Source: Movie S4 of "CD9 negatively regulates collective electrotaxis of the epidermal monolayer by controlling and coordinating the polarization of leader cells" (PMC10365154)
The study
The authors apply direct-current electric fields (EFs) to cultured sheets of human keratinocytes (HaCaT line), film them by time-lapse microscopy, and test what the membrane protein CD9 and the secreted growth factor HB-EGF do in the cells' response.

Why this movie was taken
It is the co-culture experiment. Cells overexpressing CD9 from an adenovirus (Ad-CD9) are labelled green with the membrane dye DiO (the virus also carries a GFP-tagged CD9); normal HaCaT cells (Con) are labelled red with DiI. Fluorescence is overlaid on a transmitted-light image. Three panels, all at 200 mV/mm: left, Ad-CD9 cells alone; middle, Ad-CD9 and Con cells mixed; right, the same mixture plus an antibody that neutralises HB-EGF. The printed arrow runs from + (anode, left) to - (cathode, right). Red lines and yellow arrowheads added to the images mark the paths of tracked cells. There is no clock or scale bar in the frames; the methods give 6 h of stimulation, but the frame interval is not stated.

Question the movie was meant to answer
How do the shape and movement of the green cells in the field compare across the three conditions?

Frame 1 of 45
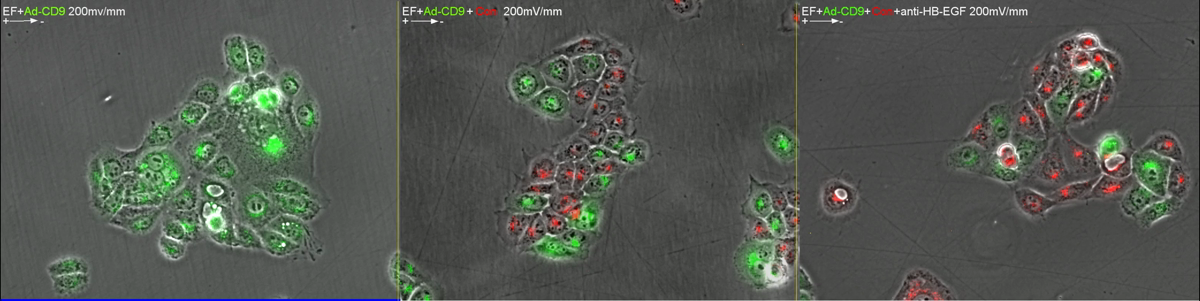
These keratinocytes grow as epithelial islands, held together by cadherin junctions and gripping the substrate through integrins. In a wound, current leaking through broken epidermis creates an electric field that can steer them. The direction is not fixed: HaCaT cells moved to the cathode in one study (PMC7163358), whereas connected HaCaT sheets moved to the anode in another, through HB-EGF shedding and EGF receptor signalling (PMC7753989). CD9, a tetraspanin, organises integrins and the membrane-bound precursor of HB-EGF; it also binds the sheddase ADAM17 and is reported to reduce HB-EGF release from keratinocytes (PMC7206579). Mixing Ad-CD9 with Con cells therefore tests whether normal neighbours can restore a response that excess CD9 weakens, and the neutralising antibody tests whether HB-EGF carries that help.

At this first frame the islands look cohesive and not yet jointly polarised. Most cells are polygonal, and in the mixture DiO-labelled Ad-CD9 cells adjoin DiI-labelled Con cells directly, close enough for contact or short-range signalling. Both labels concentrate in clumps inside cells, probably endocytosed dye, with GFP-CD9 contributing to the former. In the close-up, thin lamellae and spikes fringe free edges, including the anode-facing side, so protrusion is not confined to the cathode side. A few rounded, refractile cells may be dividing or dying. The Ad-CD9-only island also contains a broad, flattened, vesicle-rich area. Migration cannot be judged yet.

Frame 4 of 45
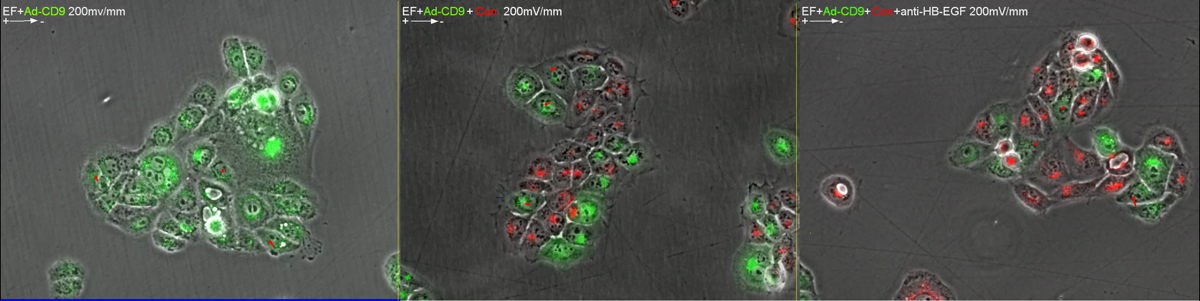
The mixed island begins to respond, but its cells do not yet agree on a direction. At the cathode-facing side they push out membrane: the Ad-CD9 cell at the island's tip replaces a smooth rim with a broader, angular lamella bearing fine spikes, and the large Ad-CD9 cell below it gains a fringed edge, while both bodies stay almost in place. At the island's base, an Ad-CD9 cell and its smaller Ad-CD9 neighbour do shift, by about a quarter of a cell width toward the cathode. On the opposite side, the tracked Ad-CD9 cell and a Con cell above it edge slightly toward the anode. The island is thus being stretched rather than carried. Con neighbours at the free edge also protrude, so this response is not limited to one cell type. Actin assembly is probably driving it, and small spikes persist on the anode side. Cell contacts hold.

The Ad-CD9-only island changes little, and its first track segments are too short to give a direction. With anti-HB-EGF, the cluster keeps its overall shape. One rounded DiI-labelled cell there resolves into two refractile bodies, probably a division, though apoptosis is possible without visible chromosomes. No difference in migration between conditions can be claimed yet.

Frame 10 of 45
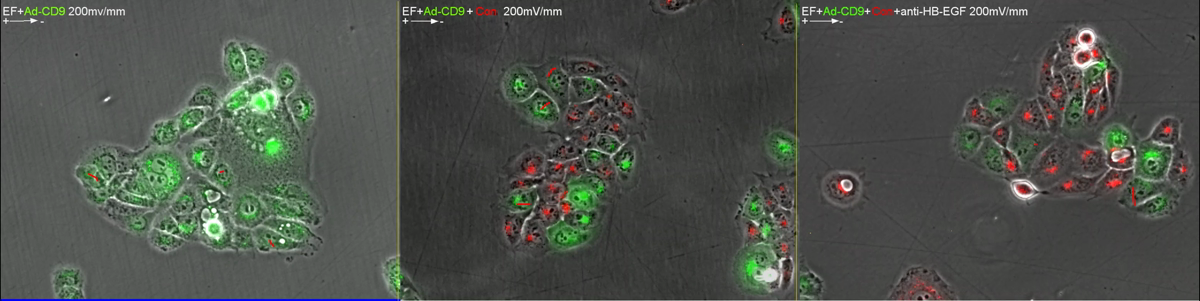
The mixed island has begun to travel, and most of it goes toward the anode. Since the last note the tracked Ad-CD9 cell, Con cells above and below it, cells of the neck and even the Ad-CD9 cell at the cathode-side tip have all shifted anodally, by roughly a fifth to a third of a cell width, while substrate marks hardly move. The Ad-CD9 cell at the base is the exception: it slides further toward the cathode, then stops and starts back. Contacts hold, so it may be drawn back by its neighbours or may repolarise itself. Spiky edges on the cathode side persist, so protrusion there does not predict where the sheet goes.

The anti-HB-EGF cluster reshapes cell by cell while its overall position barely shifts. The two refractile DiI-labelled bodies near its anode side flatten and spread into adjoining cells, which supports division over apoptosis: the daughters are probably rebuilding integrin adhesions after mitotic rounding. Below them, a spread Con cell narrows, rounds up and keeps only a thin tether to its neighbour, through either mitotic rounding or contractile detachment. An Ad-CD9 cell extends a thin lamella into the gap inside the cluster, so blocking HB-EGF has not abolished protrusion. The tracked Ad-CD9 cell at the cathode side moves mainly across the field axis. The Ad-CD9-only island keeps its shape, and its tracks remain short.

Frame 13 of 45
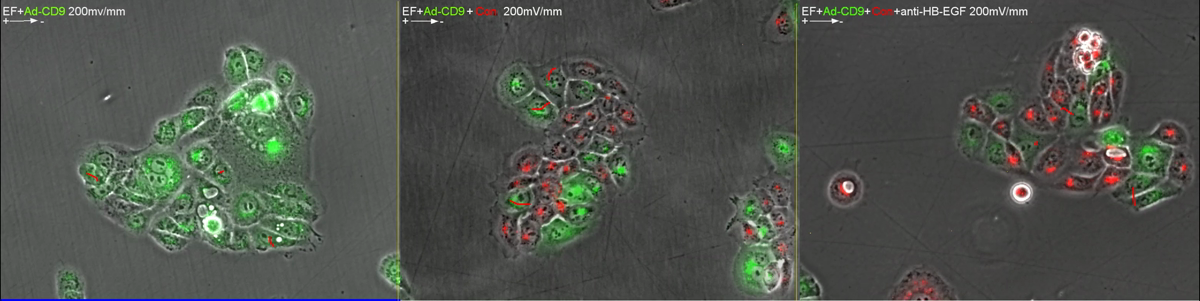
The mixed island now moves toward the anode more nearly as a unit: its base Ad-CD9 cell has reversed and travels with the rest, while Con cells at the upper cathode-side edge hold position. Substrate marks stay put, so this is not stage drift. Cathodal migration is often described for keratinocytes, but connected HaCaT sheets are reported to go this way (PMC7753989), and in companion films of this study untreated and empty-virus cells do so too. The mixture is therefore showing the normal direction for these cells, not a reversed one. The Ad-CD9 tracks in the lower lobe and at the anode side of the upper lobe lengthen anodally; a third, in the upper lobe, runs mainly across the field. The base cell draws out a tapered cathode-side end like a trailing rear. Con cells at the free anode edge spread ruffled lamellae, so traction is probably shared through intact junctions, perhaps with HB-EGF signalling.

With anti-HB-EGF, the tethered Con cell detaches from its neighbour and stays round. Two rounded DiI-labelled cells at the cluster's top become a group of about four smaller bodies, probably through division, though apoptotic fragmentation remains possible. That cluster and the Ad-CD9-only island show little net travel.

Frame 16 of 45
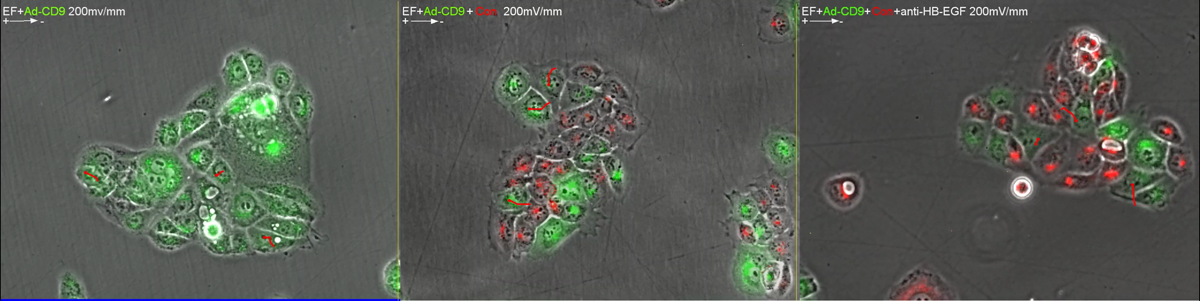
Anodal movement in the mixture now extends to a second island. At its anode-facing edge, an Ad-CD9 cell and the Con cell touching it advance together while marks on the substrate stay put. The Ad-CD9 cell withdraws its lower spike, keeps a forked upper one and fills in behind it, while its Con neighbour spreads a thin, ragged lamella the same way. This looks like repeated protrusion, adhesion and pulling rather than passive drift. Because both cell types protrude, the Con cells are probably not just towed, though these frames cannot separate HB-EGF signalling from mechanical coupling.

In the first mixed island, a Con cell at the cathode edge shifts its body anodally and leaves spiky membrane behind, probably retraction fibres, so this edge no longer holds position as I described earlier.

The Ad-CD9-only tracks gain small anodal segments, but the island barely shifts. With anti-HB-EGF, tracks lengthen mostly obliquely or across the field, without shared anodal travel. The clustered DiI-labelled bodies lose some refractility, consistent with daughters beginning to respread.

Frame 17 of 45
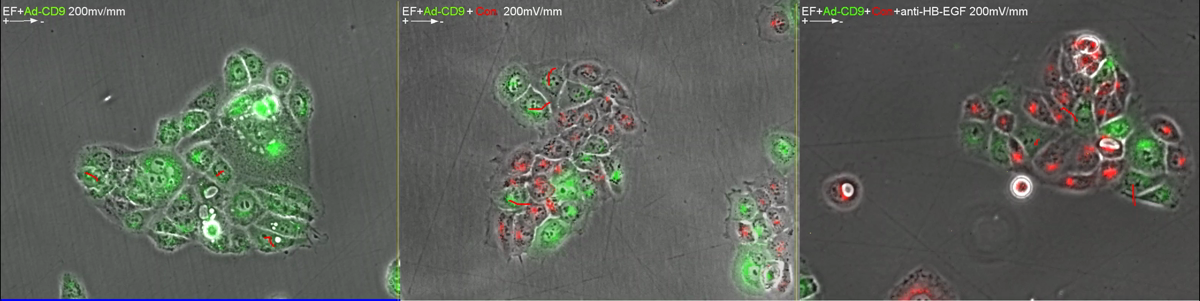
The anode-facing cells of the second mixed island are consolidating their front rather than taking another large step. The leading Ad-CD9 cell fills the space behind its forked spikes with a broad, gently concave lamella, and its body edges anodally while the spike tips stay about where they were. The spikes were probably adhesion points, with actin-driven membrane spreading between them. The adjoining Con cell hardly moves its body: its upper spike draws back and its lamella becomes smoother, so the pair's advance is stepwise and not synchronous. A Con neighbour above pushes a small ruffle anodally, which again shows that protrusion is shared by both cell types.

At the first island's cathode side, a Con cell withdraws a long, dark membrane tail while its body barely shifts, consistent with rear release, probably by adhesion loss and actomyosin contraction. The Ad-CD9-only and anti-HB-EGF clusters show no clear net change, so this interval adds little to the comparison.

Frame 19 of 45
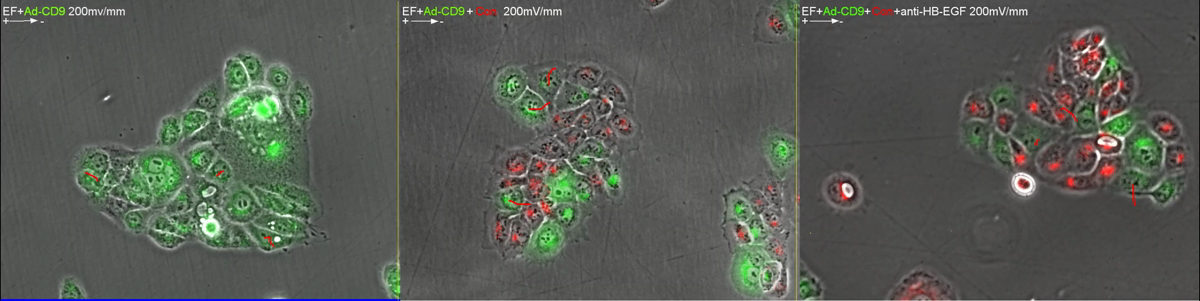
The Ad-CD9 cell at the base of the first mixed island completes a change of polarity. Its tapered cathode-side end withdraws and the body becomes rounder, while fine spikes and a broad lamella spread along its free lower and anode-facing margin, probably through new actin-driven protrusion and adhesion. The taper was therefore a trailing rear, and in this cell protrusion now sits on the side toward which the body is slowly moving. A thinner, weakly labelled, angular lamella remains on its cathode side, but that belongs to the small Ad-CD9 neighbour. Higher up, a Con cell shifts its body a little anodally and leaves an angular, thin lamella behind, consistent with incomplete rear release. The island stays cohesive.

With anti-HB-EGF, the bodies at the cluster's top flatten and lose much of their refractility, strengthening division over apoptosis. The tracked Ad-CD9 cell at the lower cathode side creeps further across the field, and the two Ad-CD9 cells there draw apart at their lower margin, leaving a thin strand. Protrusion and contraction thus continue without shared anodal travel. The Ad-CD9-only island changes little over this short interval.

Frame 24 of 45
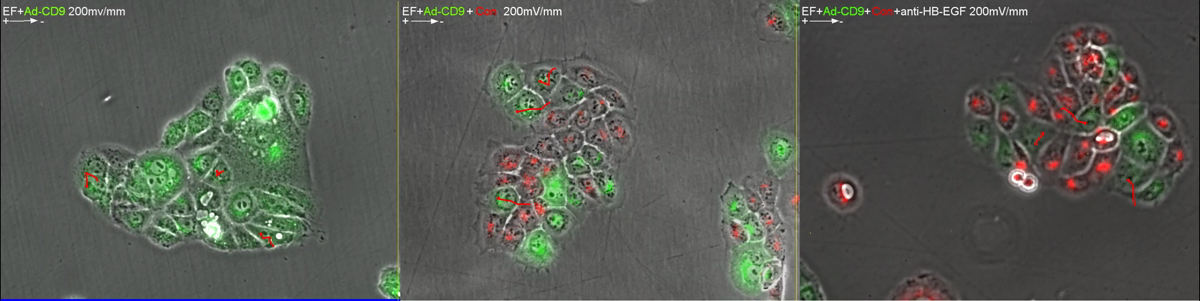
The detached Con cell in the anti-HB-EGF mixture divides, so its earlier rounding was probably mitotic, not contractile detachment or death. It splits into two lobes, blebs briefly as the actomyosin cortex constricts it, then settles as two smooth, still-refractile daughters. The cell cycle therefore continues with HB-EGF neutralised. In the same cluster, the two lower Ad-CD9 cells close the gap they had opened and the strand disappears, so that separation was reversible spreading and retraction. Their neighbours' tracks lengthen in mixed directions: one Ad-CD9 cell obliquely toward the cathode, others mostly across the field. No shared anodal drive is evident.

In the mixture without antibody, the upper-lobe Ad-CD9 tracks lengthen anodally, and the tracked lower cell and the island's base cell shift the same way, with contacts intact. This contrast fits HB-EGF supporting directional coordination, as reported for HaCaT sheets (PMC7753989), but few cells are tracked. Ad-CD9-only tracks stay short and turn back or wander. That island is not inert, however: its upper cells keep sinking toward the main body, across the field, and its outline shrinks, so it is contracting without travelling.

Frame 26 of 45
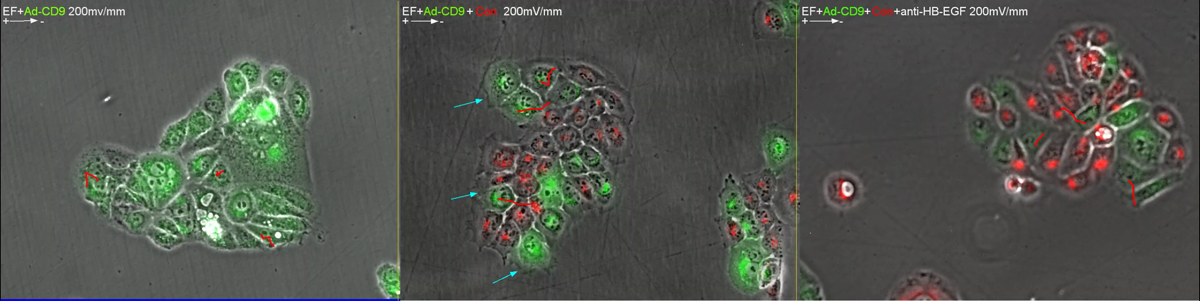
In the mixture, the Ad-CD9 cells keep protruding at the anode-facing edge, but body movement is slight once a small shift of the substrate marks is allowed for. The base cell advances most, creeping anodally behind a broad, thin, spiky lamella. The authors' new arrows single out this cell and two other Ad-CD9 cells on that side, where flat membrane borders the free surface. In the second island, the leading Ad-CD9 cell lengthens its forked tip mainly across the field while its body barely advances. The tip is therefore also an active protrusion, not just the fixed adhesion point I suggested, probably driven by actin assembly.

With anti-HB-EGF, the two Con daughters lose refractility and start to flatten, as expected when adhesion is rebuilt after mitosis. The lowest Ad-CD9 cell on the cathode side narrows into a spindle oblique to the field, so cells there still reshape without shared anodal travel. The Ad-CD9-only island stays essentially unchanged.

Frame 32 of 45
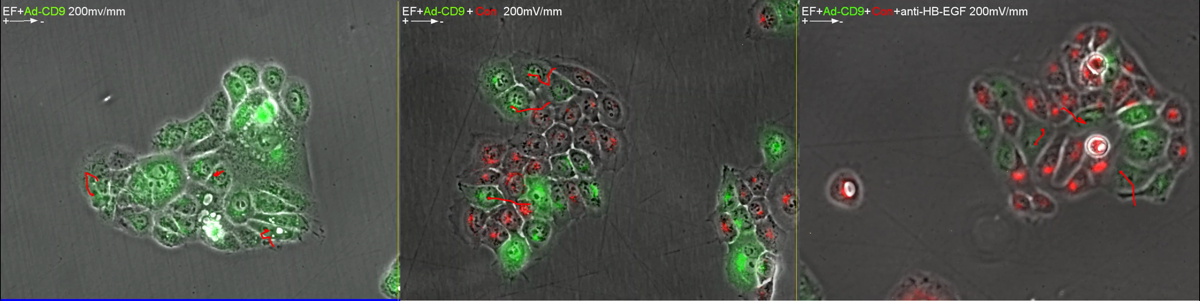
The mixed island speeds up toward the anode, and one of its Ad-CD9 cells changes shape to match. The tracked Ad-CD9 cell at the anode side turns from a rounded polygon into a wedge, thrusting a spiky lamella far out over free substrate; the tip blunts, then sharpens again, as expected for repeated actin-driven protrusion and adhesion. It looks polarised along its direction of travel. The Ad-CD9 cell at the base moves furthest, by more than half a cell width. Con cells beside them move almost as far, cells on the cathode side somewhat less, and the upper lobe lags, while substrate scratches do not follow. The lower half therefore leads. Neighbour order and contacts persist, so junctions probably transmit traction across both cell types, though shared signalling could also contribute. In the upper lobe, one Ad-CD9 track bends across the field at its anodal end, so direction is biased, not fixed.

With anti-HB-EGF, a central Con cell rounds into a refractile sphere. It has carried a bright-walled body since the start, a vacuole or perhaps an engulfed cell, which breaks into drops as it rounds; mitosis is likely, but stress or death is possible. Another cell near the top rounds later. The earlier daughters flatten beside the cluster. Ad-CD9 tracks remain oblique or across the field. The Ad-CD9-only island does not travel.

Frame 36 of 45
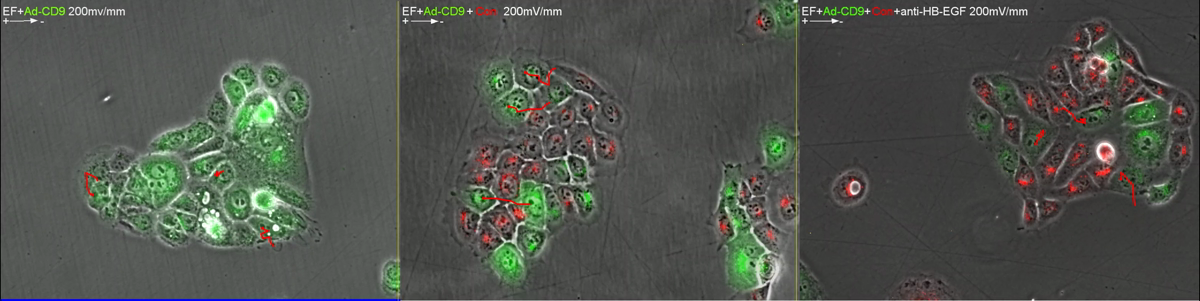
The lower half of the untreated mixture keeps advancing toward the anode at about its previous pace: the tracked and base Ad-CD9 cells and their Con neighbours each gain roughly a third of a cell width, partly masked by a small opposite shift of the whole view. The tracked Ad-CD9 cell stays wedge-shaped with its lamella toward the anode, and the upper lobe barely moves. Contacts hold, so the faster lower cells are probably straining the sheet.

Elsewhere cells round up or divide. With anti-HB-EGF, the upper rounded Con cell stays spherical, then becomes lobed at the end of the interval. This supports a mitotic cell starting to divide, although blebbing death is not excluded until daughters spread. The central Con cell stays refractile throughout, so it is probably still in mitosis, but arrest or death remains possible. In the Ad-CD9-only island, an elongated cell near the lower cathode-facing edge shortens and rounds up, probably also entering mitosis; its neighbours hold their places.

With anti-HB-EGF, the central Ad-CD9 track doubles back on itself and the lower cathode-side track ends in a small hook, so these cells are motile without persistent direction. The directional contrast with the untreated mixture therefore keeps growing.

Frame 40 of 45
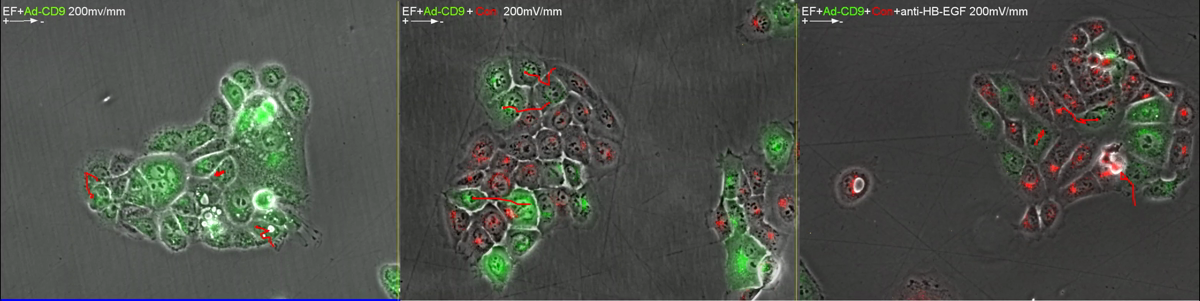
The lower half of the mixed island advances again toward the anode, but unevenly. Its tracked Ad-CD9 cell, the tall Ad-CD9 cell beside it and the base cell move together, as do the Con cells among them, while cells along the cathode-side edge lag and the upper lobe trails further. One lagging Ad-CD9 cell there narrows, and its Con and Ad-CD9 neighbours keep thin lamellae spread behind them, consistent with slow rear release. Contacts hold, so anode-side traction is probably stretching the sheet, though uneven signalling could also explain the lag.

With anti-HB-EGF, the central rounded Con cell elongates across the field, splits into two lobes and then blebs. That favours cytokinesis over mitotic arrest, although death cannot be excluded until daughters spread. The upper Con cell remains a refractile, lobed group, still unresolved. The Ad-CD9 tracks there stay oblique, crosswise or, for the central cell, turn cathodally, with no shared anodal travel. In the Ad-CD9-only island, the newly rounded cell has not visibly divided and the cluster holds its place.

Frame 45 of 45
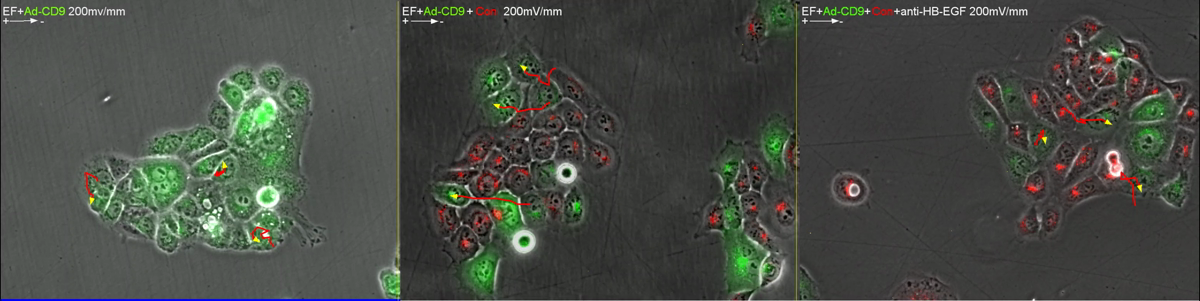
Two Ad-CD9 cells at the cathode-facing edge of the mixed island round into smooth, refractile spheres, the lower one drawing in its thin lamella as it detaches from the base cell. Both are probably entering mitosis, losing substrate adhesion while the cortex stiffens, though death is possible since neither divides here. The upper sphere is the cell I called stretched and lagging; its narrowing was more likely early rounding. Meanwhile the base and tracked lower Ad-CD9 cells keep advancing toward the anode, so migration does not need those rear neighbours.

With anti-HB-EGF, the upper Con group flattens, supporting division; the central Con cell stays two-lobed and refractile. The rounded Ad-CD9-only cell remains undivided.

The three tracks in the mixture end anodal of their starts. With Ad-CD9 alone they are short and diverge, and with antibody all three end slightly or clearly cathodal of where they began. Untreated and empty-virus cells in companion films travel anodally, and added HB-EGF restores that direction to Ad-CD9 cells. Con neighbours and available HB-EGF therefore probably restore shared anodal direction that excess CD9 weakens, rather than motility itself. Few tracks, and no control antibody shown, limit that conclusion.

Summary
Keratinocytes in these islands crawl by actin-driven protrusion, integrin adhesion and rear release, while junctions hold them together. Connected HaCaT sheets are reported to move to the anode through HB-EGF shedding by ADAM17 and EGF receptor signalling (PMC7753989); CD9 binds ADAM17 and is reported to reduce that shedding in keratinocytes (PMC7206579). The frames carry no clock; if they span the stated 6 h, each is about 8 min.

In the untreated mixture, the Ad-CD9 cell at the base first slid about half a cell width toward the cathode, then reversed. Most other cells were moving anodally by frame 10, and a second island followed by frame 16. The lower half led, travelling about two to three cell widths by frame 45; the upper lobe lagged. Con cells at the anode edge moved about as far as Ad-CD9 cells, so traction or signals were probably shared. Two Ad-CD9 cells rounded up at the end.

The Ad-CD9-only island contracted, its upper cells sinking about a cell width across the field, but hardly travelled. With anti-HB-EGF, cells protruded, rearranged and divided (one Con cell by frame 24), while the anode-facing edge withdrew about one cell width toward the cathode.

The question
Largely answered, on few cells. Alone, Ad-CD9 cells stay mostly polygonal and packed, and wander with little net displacement. Mixed with Con cells, some at the anode side and base spread broad, spiky lamellae (frames 19, 26), one becomes an anode-pointing wedge (from frame 28), and all three tracked cells end anodal of where they began. With anti-HB-EGF, Ad-CD9 cells still reshape, but no tracked cell ends anodal of its start and one ends well toward the cathode. Companion films supply references: no-field cells wander, untreated and empty-virus cells travel far to the anode, Ad-CD9 cells barely, and added HB-EGF restores anodal travel. The reading that fits best is that Con neighbours restore a normal anodal response to Ad-CD9 cells, and that HB-EGF is needed for it. Few tracked cells, one main island per condition and no control antibody limit this.

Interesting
First, who leads whom? Anodal travel is the normal direction here, so Con cells probably lend direction to Ad-CD9 neighbours, by released HB-EGF, by pulling, or both. An Ad-CD9 cell standing beside the second island hardly moves, which hints that contact matters, but it is one cell. I am fairly sure of the movement, unsure of the cause. Conditioned medium from Con cells, and weakening E-cadherin or blocking EGF receptors in one cell type only, would separate these.

Second, protrusion and travel match late but not early: cathode-side lamellae appear before anodal movement, whereas later the base and tracked cells protrude on the side toward which they move. The base cell's reversal suggests polarity takes time to align. I am moderately sure of the sequence. Traction-force microscopy with live actin and paxillin reporters, and ADAM17 localisation, would test it.

Third, Con cells round up and divide despite anti-HB-EGF, so acute neutralisation does not stop cells completing mitosis; they may have committed earlier. I am confident of the frame 24 division, but cannot compare rates. FUCCI reporters and counts across many islands would, and would also show whether the Ad-CD9 cells that rounded late were mitotic.

